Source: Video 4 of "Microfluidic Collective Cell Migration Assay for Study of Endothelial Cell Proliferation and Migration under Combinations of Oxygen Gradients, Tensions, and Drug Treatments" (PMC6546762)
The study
The authors build a PDMS microfluidic device in which human umbilical vein endothelial cells (HUVECs) grow to confluence on fibronectin. Laminar streams of trypsin along both sides then remove the outer cells, leaving a central strip (about 300 µm wide according to the paper) with cell-free areas to its left and right. They study migration and proliferation under uniform normoxia, an oxygen gradient or uniform hypoxia, with or without drugs.

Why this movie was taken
It is the uniform hypoxia example (1% O2 set by the incubator), in normal growth medium without drug and without flow. Companion movies show normoxia and an oxygen gradient. Single panel, unlabelled cells in brightfield phase; no fluorescent marker. The culture channel runs vertically and is 1 mm wide; 100 µm walls separate it from the neighbouring channels. The movie covers 16 h; live recordings in the paper were taken every 3 min. No clock or scale bar is visible.

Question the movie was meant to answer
How do the cells and the two edges of the strip behave over time under uniformly low oxygen, and how do the left and right sides compare?

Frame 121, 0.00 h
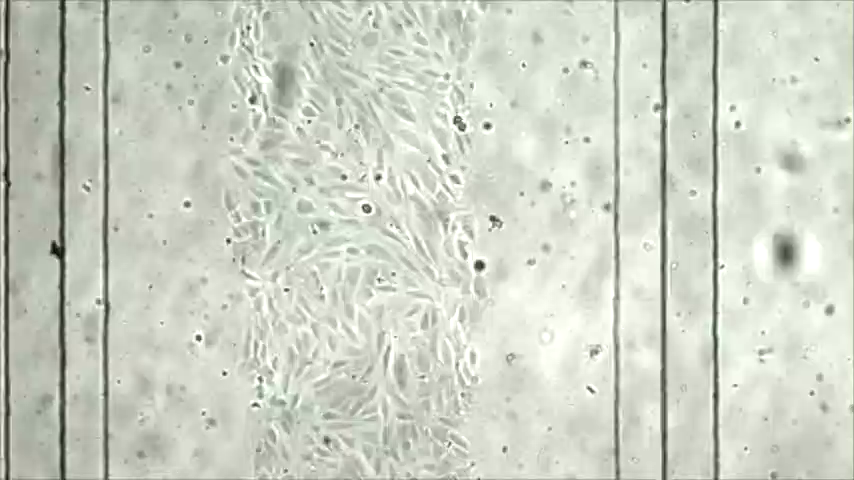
HUVECs, the endothelial cells that line the umbilical vein, form a sheet here on fibronectin. They grip the matrix through integrins and each other through VE-cadherin junctions, and crowding in a confluent sheet restrains their movement and division. Free space normally releases this restraint: edge cells polarise, push Rac-driven lamellipodia outward and pull followers along through their junctions. Low oxygen stabilises HIF, which shifts metabolism toward glycolysis and raises angiogenic signals such as VEGF. The experiment asks how the sheet spreads at 1% O2. Because both edges meet the same oxygen, they serve as matched controls, and neither should be favoured by an oxygen difference.

At the start, the sheet is a continuous strip with bare substrate on both sides. Scaled to the 1 mm channel, it is roughly 450 µm wide, more than the nominal 300 µm. Interior cells are flat and elongated, packed into locally aligned patches that curve into one another. Many cells along both borders are narrower and ringed by brighter phase halos, so they are thicker and less spread, probably because trypsin loosened their adhesions. Neither border shows clear broad lamellipodia or an organised advance, so the two sides start in a similar state. Low oxygen cannot be read from cell shape here.

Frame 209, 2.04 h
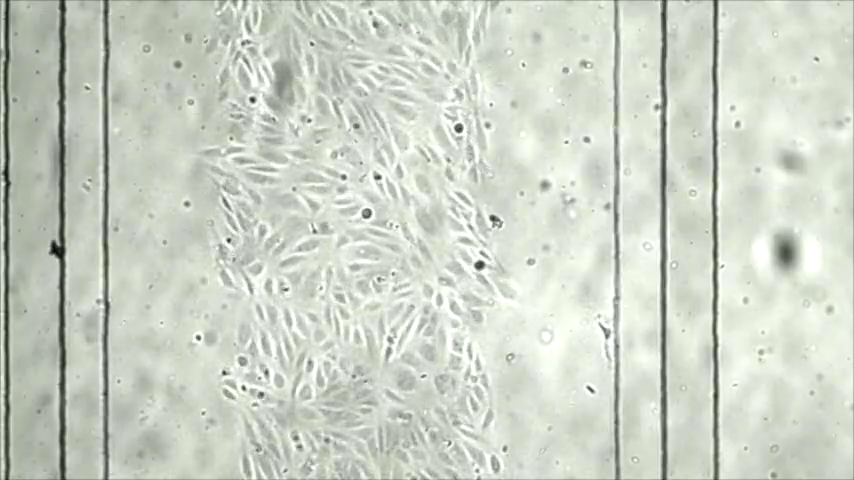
The sheet has begun to spread into the space on both sides while some of its cells divide. Border cells that were narrow and haloed at the start have mostly flattened, which suggests they have re-formed integrin adhesions on the fibronectin after trypsin. Scaled to the channel, each border has moved out by only about 20 µm on average, and unevenly. On the left, a group of elongated cells has turned to point outward at the tip of a bulge; on the right, a small tongue of cells reaches out lower down. Cells behind these tips share their orientation, as expected if leaders pull on followers through VE-cadherin junctions, though forces are not visible here.

In the right interior, one cell becomes two compact bodies at about 0.9 h; just below it, another rounds up by 1.7 h and splits by 1.8 h, and the bodies then flatten again. Mitosis therefore completes at 1% O2, probably in cells already in cycle. Other interior cells realign while staying in contact, so the strip widens without tearing. Neither side is clearly ahead, as expected under uniform oxygen. Separately, what is probably a stray surviving cell has spread along the right channel wall.

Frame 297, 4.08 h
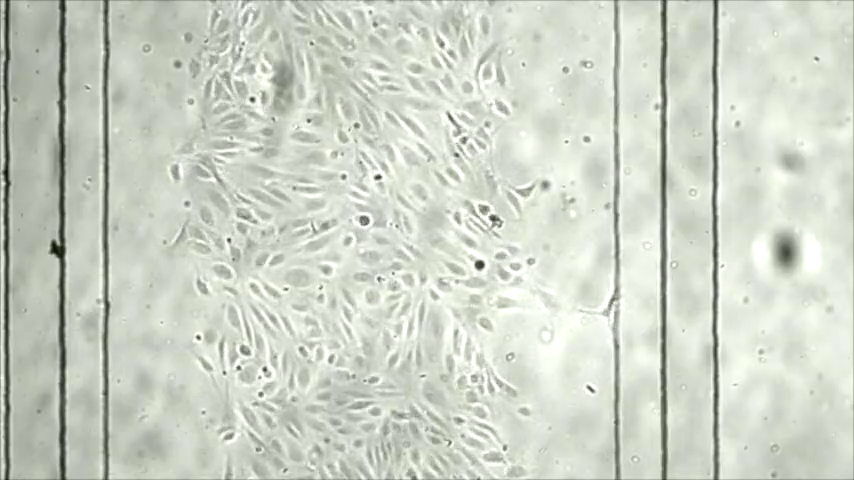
The sheet now spreads faster on both sides: each border has advanced roughly 50 µm in two hours, and the strip has widened to about 600 µm. Leaders have emerged, including a fan-shaped cell reaching out from the right border and a spiky, pointed one on the left. Their shapes suggest Rac-driven protrusion at the front and adhesion at the rear. Gaps open between some border cells, so coupling there is looser, while interior cells stay in contact, flatten and broaden. Spreading and rearrangement probably supply most of the new area, because few divisions are recognisable inside the strip.

The stray cell at the right wall rounds up by about 3 h, is two bodies by 3.3 h, and both then re-spread on the wall, so it divided. Mitosis at 1% O2 therefore completes outside the sheet as well as inside it, although this cell may have entered the cycle earlier. A long, thin process now extends from the wall toward the sheet; contact is unclear. Both sides advance comparably, with local variation greater than any left-right difference.

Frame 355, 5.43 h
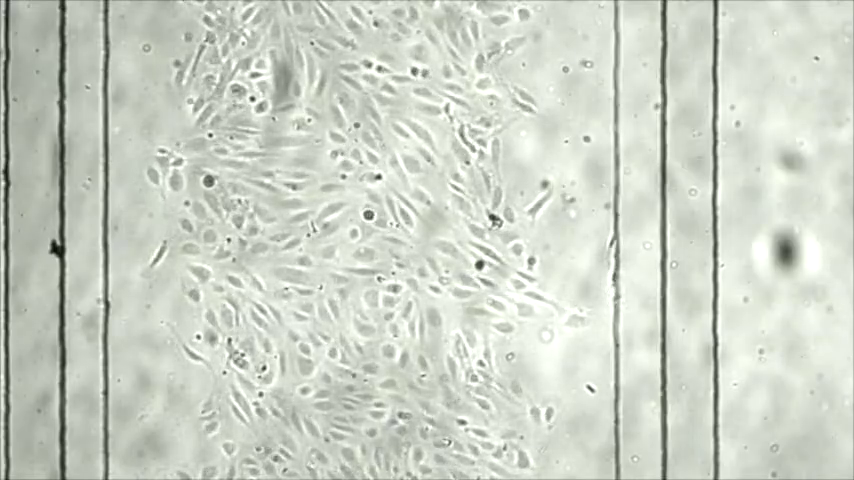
The sheet keeps spreading while some of its cells divide. In the upper interior, one cell rounds up by about 5.1 h and is a pair of small bodies by 5.3 h; a neighbour splits by 5.43 h in the same way. Mitosis therefore proceeds inside the strip at 1% O2, though these cells may have begun their cycles before the assay. Near the left border the opposite happens: a cell stretched into a long spindle breaks into a beaded string at about 4.4 h, and a dark, rounded body has stayed there since without splitting. Collapse with beading suggests early apoptosis rather than mitotic rounding.

Both borders advance at roughly their earlier pace. The right-hand leader and the spiky left one have become spindle-shaped and stand apart from the sheet, so protrusion has probably outpaced junctional coupling there. On the right, a tongue of aligned cells nears the wall. The process from the wall cell is lost by about 5 h, yet the tongue remains extended, so it does not need that tether to hold its position. This tongue gives the right a local lead, not a side-wide one.

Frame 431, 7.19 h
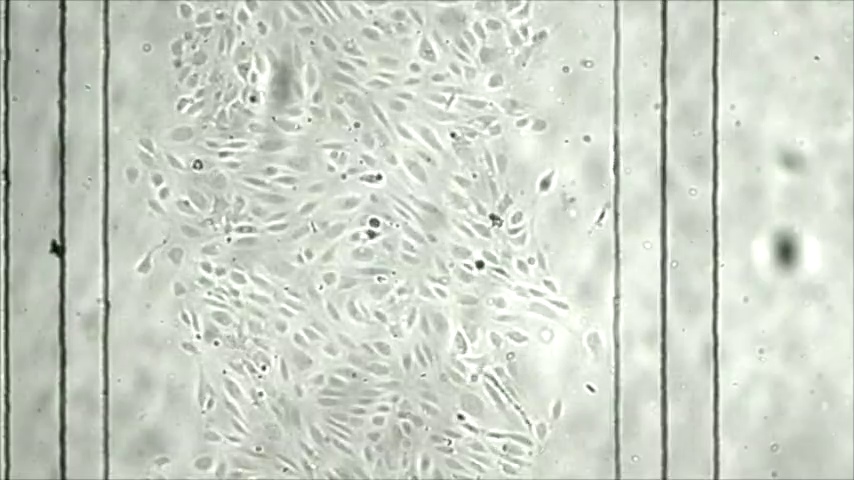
Divisions now accompany migration at both borders. In the leftward bulge, one cell thickens by about 6.6 h, is two compact bodies by 6.9 h and leaves two flatter cells by 7.19 h. Lower on the left, rounded cells give small bodies between about 5.7 and 6.3 h, then flatten; paired bodies also appear briefly along the right. These pairs most likely come from mitosis, in which cells loosen adhesions, split and grip the fibronectin again, so 1% O2 still permits completion.

The rounded cell near the left border that came from the beaded spindle instead shrinks and never splits, which supports death. In the interior, a cell that has been rounded since the start acquires a dark companion between about 7.05 and 7.19 h; the pale neighbour beside it remains, so this is another cell that has condensed quickly, and division is uncertain.

Both borders advance modestly. The right tongue's leader separates and moves toward the wall, while the tongue behind it stalls, consistent with weakened junctions; higher up, a wall cell crawls into the gap. Neither side leads consistently.

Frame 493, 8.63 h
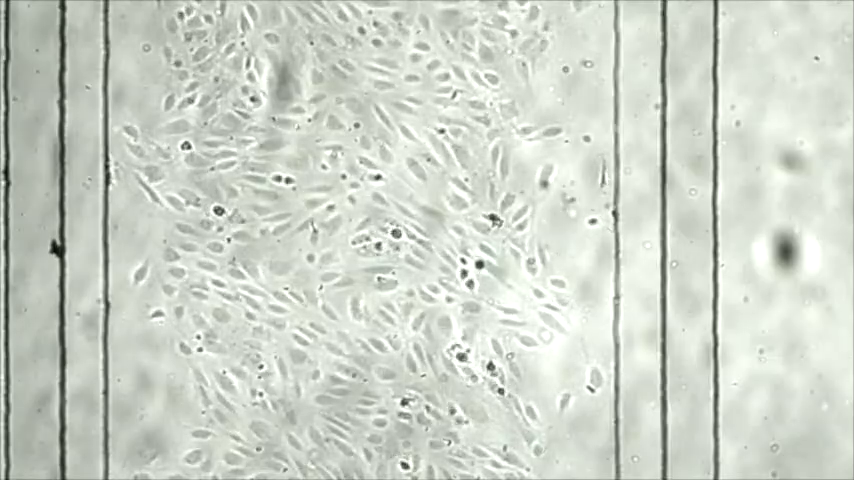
Cell death now becomes conspicuous within the spreading sheet. The dark companion seen in the interior at 7.19 h breaks into a cluster of small bodies by about 7.7 h, so it was probably a dying cell rather than a daughter. Near the left border, a flat cell turns granular, then contracts by about 7.7 h to a dark body ringed by fragments. Near the lower right border, a thin, beaded cell collapses by 7.4 h, and cells beside it and farther inside darken and fragment. This fits apoptosis, in which caspase-cut ROCK1 drives forceful contraction and blebbing (PMC8087448). Low oxygen, trypsin damage or local stress could contribute.

Division continues alongside: in the upper interior a cell holds a bar-like chromosome plate from about 7.7 h and separates into two by 8.2 h, and a right-interior cell rounds at about 8.4 h and is two bodies by 8.63 h. The surrounding sheet stays continuous. Both borders advance modestly; the left bulge's front appears to reach its wall. On the right the tongue stays nearly stalled, although its detached leader sends a long, thin process back toward it at about 8 h. These are local differences, with no side-wide lead.

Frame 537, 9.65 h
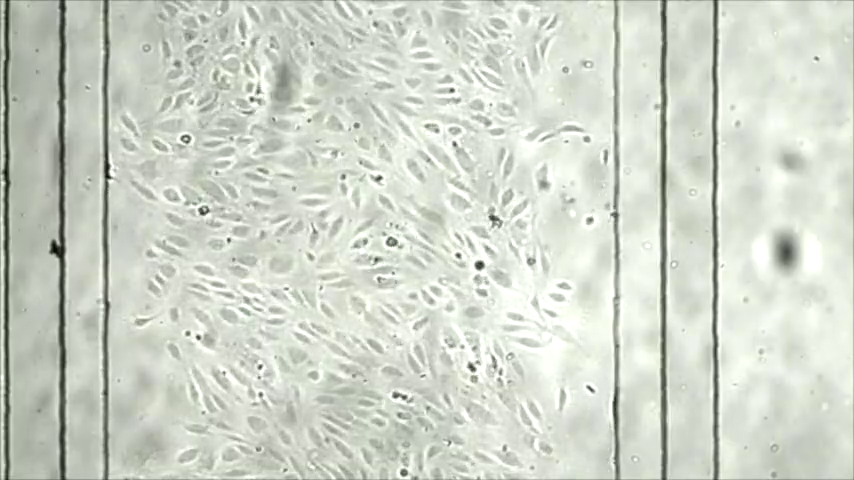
The sheet keeps widening by local advances while failing cells stay within it. On the left, mid-border cells move out by roughly 30-40 µm, and a dark, rounded remnant among them shifts the same way, probably carried by its neighbours. The detached cell ahead of this stretch darkens at about 8.8 h, is two bodies by 9.04 h, and both flatten and join the border cells by 9.65 h. It divided, so a cell without neighbours at the front can still complete mitosis at 1% O2. On the right, elongated cells near the upper border reach farther out, while the tongue stays nearly stalled despite fine processes at its front.

The tongue's detached leader is drawn onto the wall between about 8.7 and 8.9 h, faster than its earlier crawling. Its thin process toward the tongue is left behind and fades, so its rear probably lost adhesion and actomyosin pulled the body to the end gripping the wall.

An interior pair flattens by about 9 h, and the right-interior pair seen at 8.63 h pales and starts to spread, favouring division. Nearby apoptotic-looking clusters break up further, yet surrounding cells remain continuous. Neither side leads overall.

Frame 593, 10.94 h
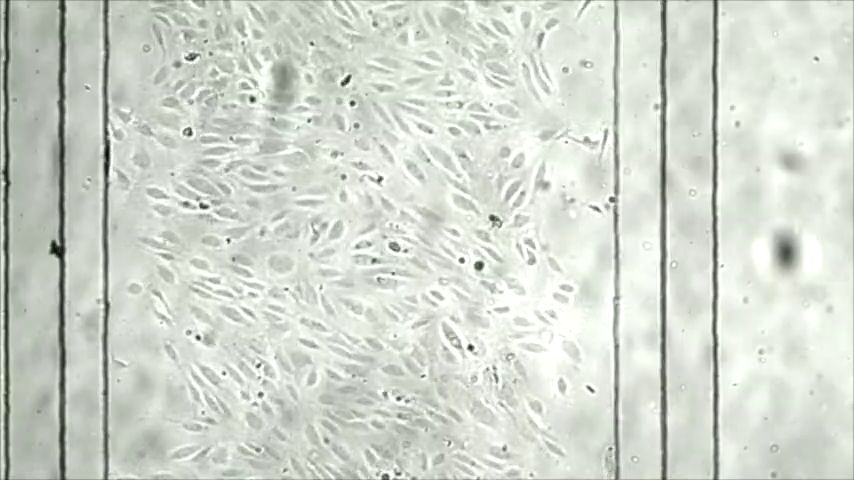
Both fronts close on their walls through leading cells, while the sheet behind advances little. On the left, bulge cells now lie against the wall; lower down, a spindle cell appears to leave the border by about 9.9 h and crawls along the gap alone, so motility does not require junctions with followers. On the right, the upper spindle-shaped leader extends until about 10.5 h, then thins into a branched process ending close to an upper wall cell, which leans outward. Contact is likely but unproven. The right tongue broadens slightly, without a clear advance of its tip, and neither side leads overall.

Death continues: dark, irregular bodies appear in the upper interior by 9.9 h and at upper left by 10.5 h. The lower-right cluster meanwhile dwindles to one main dark body by about 10.4 h. The smaller fragments may be engulfed, as endothelial cells can do, but dispersal is equally possible. Beside that body, a spread cell thickens from about 10.8 h and shows dark bands across its middle, more like a cell entering division than one filled with fragments. The surrounding sheet stays continuous.

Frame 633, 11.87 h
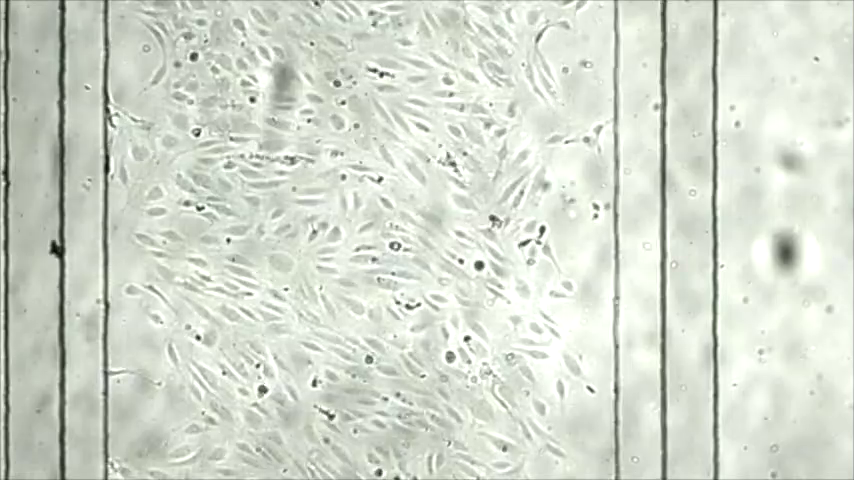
Cell death now spreads to more sites while both fronts barely advance. Dark bodies in the channel, some of them debris, rise from about 35 to over 50 within the hour. At the right border, a bright, thickened cell breaks into dark bodies between about 11.1 and 11.25 h, and these remain as compact fragments. Farther inside, one cell becomes a beaded string by 11.57 h, then clumps within minutes. By 11.87 h another row of beads and a granular cluster have appeared in the upper interior, the row within about five minutes. This fast collapse fits apoptosis, with actomyosin contraction probably pulling the cell apart. Death on both sides and in the middle would fit uniform hypoxia but also general culture stress.

Division has not stopped: the banded cell at lower right splits in two at about 11.04 h and both parts re-spread. A neighbour rounds by about 11.6 h and stays round, so it may be in mitosis or failing. Neighbours keep the sheet continuous.

On the left, the lone spindle cell stretches a thin process that reaches the wall. On the right, the wall cell spreads and branches beside the upper leader, making contact likelier. Neither side leads.

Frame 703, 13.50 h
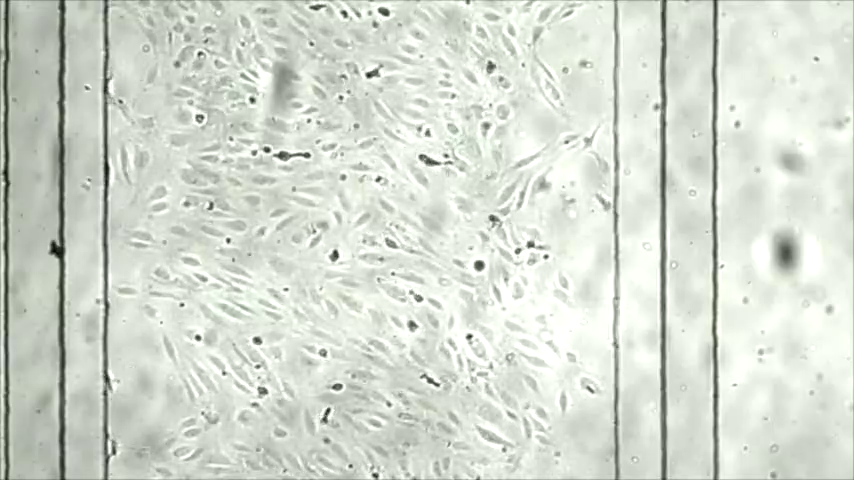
Death continues, mostly in the interior, while the fronts make contact with the walls through a few cells. The beaded row in the upper interior contracts into one dark, elongated remnant with two small bodies beside it by about 12.6 h, and the granular cluster compacts more slowly. These remnants then persist, so contraction outpaces clearance. New dark bodies appear in the mid-interior by 12.15 h and toward the lower right by about 12.6 h. A rounded, dark interior cell instead becomes elongated and granular after 12.7 h, perhaps re-spreading or overrun by a neighbour. The cell that rounded at lower right at 11.6 h becomes a pair of bodies by about 12.8 h that then spread, so it probably divided after an unusually long rounded phase. The sheet stays continuous, so neighbours probably spread to cover losses.

On the left, the lone spindle cell bends, shortens and gathers against the wall by about 13.2 h, probably because actomyosin contraction pulls it toward its anchored tip. On the right, aligned, elongated cells now form a stream behind the upper leader, reaching almost to the wall: collective guidance is likely there, although junctional pulling is inferred. Elsewhere the borders move little, and neither side leads overall.

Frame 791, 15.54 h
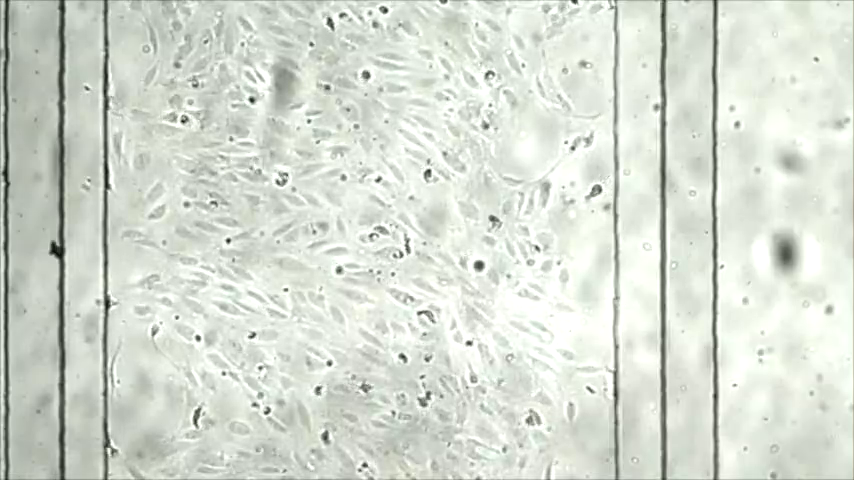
The advance stalls at its leading points while cells keep dying in the interior. On the right, the uppermost follower in the stream stretches into a thin, curved strand along a rounded gap from about 13.9 h and keeps thinning to 15.54 h. The leader's process still reaches the wall at 14.86 h but is lost by about 15.4 h, and the leader is left as compact, dark bodies. The other followers shorten and turn without moving outward. Collective guidance there did not secure the ground, probably because the leader failed or lost its grip while the strand stayed under tension. Lower on that side, thin processes reach the wall. On the left, cells lower on the border fragment and the space beside them looks barer, while mid-border cells hold their position.

In the central interior, a granular cell collapses into two round bodies by 14.86 h, and one becomes a beaded string by about 15 h; others fragment lower down. The elongated upper remnant compacts between 14.7 and 14.9 h, so it was still contracting rather than being cleared. Most neighbours stay in contact. Neither side leads, as uniform oxygen predicts; the normoxic companion strip also gathers dark bodies over these hours, so hypoxia need not be their cause.

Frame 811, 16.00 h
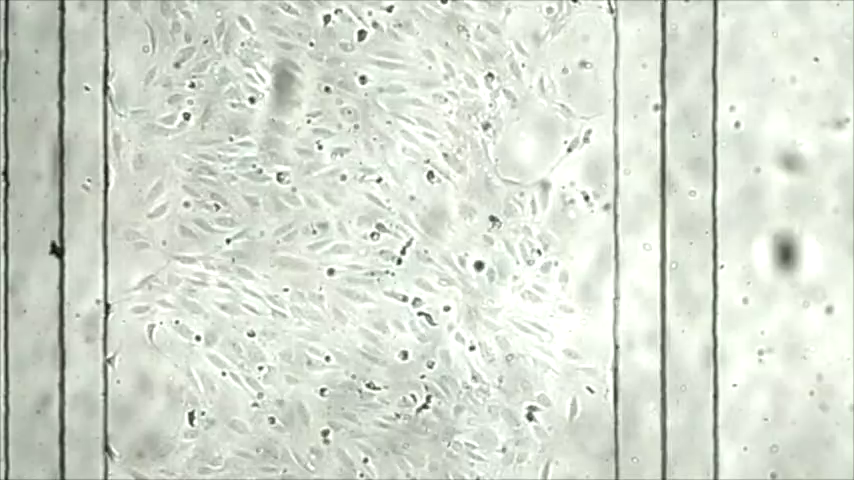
Cells keep failing through the end of the movie while the borders gain no clear ground. In the central interior, a pale, spread cell darkens and separates into compact bodies between about 15.9 and 16.00 h; the movie ends too soon to tell fragmentation from division. The beaded string beside it persists. At lower right, a dark, granular border cell rounds by 15.77 h, then breaks apart. The dark cell near the right wall scatters into small fragments after about 15.77 h. The last two fit apoptotic contraction and blebbing, though necrosis is not excluded.

The curved strand still frames the right-hand gap without refilling it, and the fine process lower on that side no longer clearly reaches the wall. On the left, a long, thin process along the lower wall disappears by 16.00 h, leaving a small, compact cell body there, so the cell probably recoiled onto its wall adhesion.

Over 16 h, HUVECs at 1% O2 migrated and divided, but both borders stalled in the later hours. Neither side consistently led, as uniform oxygen predicts. Dark bodies are about as numerous in the normoxic companion strip at its end, so this movie gives no sign that hypoxia caused the death.

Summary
HUVECs were freed from confinement on two sides, and the strip spread by flattening, border protrusion and follower movement. At 0 h it was about 450 µm wide, with many narrow, haloed border cells. By 2 h these had mostly flattened, and the borders had moved out about 20 µm each. By 4-5.4 h fan-shaped, spiky and spindle-shaped leaders had emerged and the strip was 600-700 µm wide. Divisions ran alongside migration, in the interior, at the borders and in cells outside the sheet, from 0.9 h to at least 11 h and probably 12.8 h. Coupling loosened at some tips, so leaders separated or crawled alone, while interior cells stayed mostly in contact. The first clear collapse came at 4.4 h, more cells beaded and fragmented from about 7 h, and dark bodies rose sharply between 11 and 12 h, which fits apoptosis. Spreading slowed after about 10 h, and processes and single cells, rather than the whole border, reached the walls. By 15.4 h the upper right leader had lost the wall and its follower had thinned to a strand. Most neighbours still covered the interior losses. Integrin, Rac, VE-cadherin and HIF activity are inferred from other work, not seen here.

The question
Under uniform 1% O2 both edges advanced irregularly, by roughly 105-130 µm by 5.43 h and nearly 200 µm by 11.87 h, then stalled or locally retreated by 16 h. The left bulge and right tongue gave local leads at different heights, but neither side led consistently. This fits the absence of an oxygen difference, though one strip cannot exclude a small bias. In the normoxic companion strip the edges had moved only about 50-75 µm by 5.4 h but kept a steadier pace and reached nearly 200 µm by 16 h. The hypoxic strip was therefore earlier, not farther. That agrees with other work in which hypoxia at 2% O2 triggers signalling that promotes endothelial migration (PMC6476958), but the strips also began with differently damaged edges, and nearness to the walls may explain the later stall. One strip per condition cannot show whether oxygen sets the speed.

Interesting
First, cells that lay in variously oriented patches at 0 h share a common oblique tilt over much of the sheet by 11.87 h: an alignment index (1 = all parallel) rises from about 0.47 at 2 h to 0.67, then falls to 0.59 by 16 h. Dense elongated cells can align collectively. The normoxic strip tilts the opposite way for most of its movie, which argues against a fixed handedness. Confidence is moderate for alignment and very low for handedness. Orientation maps across many strips, with and without myosin inhibition, would test it.

Second, death rises hours after migration begins, and remnants often persist. The normoxic strip also gains fragmented cells at about 10.5-12 h and ends with as many dark bodies (69 against 66, counts that include some debris). Trypsin or culture stress shared by both strips is therefore at least as likely a cause as hypoxia. Confidence is high for cell loss, moderate for apoptosis and low for cause. Live caspase-3 reporters, caspase inhibition and matched replicate strips would separate these.

Third, a smooth, curved strand frames a rounded gap on the right from about 13.9 h and thins until 16 h while its neighbours shorten. It may be a contractile cell or actin cable under tension between anchored points. Confidence is low to moderate. Imaging F-actin and myosin, then cutting the strand with a laser, would show whether it recoils.

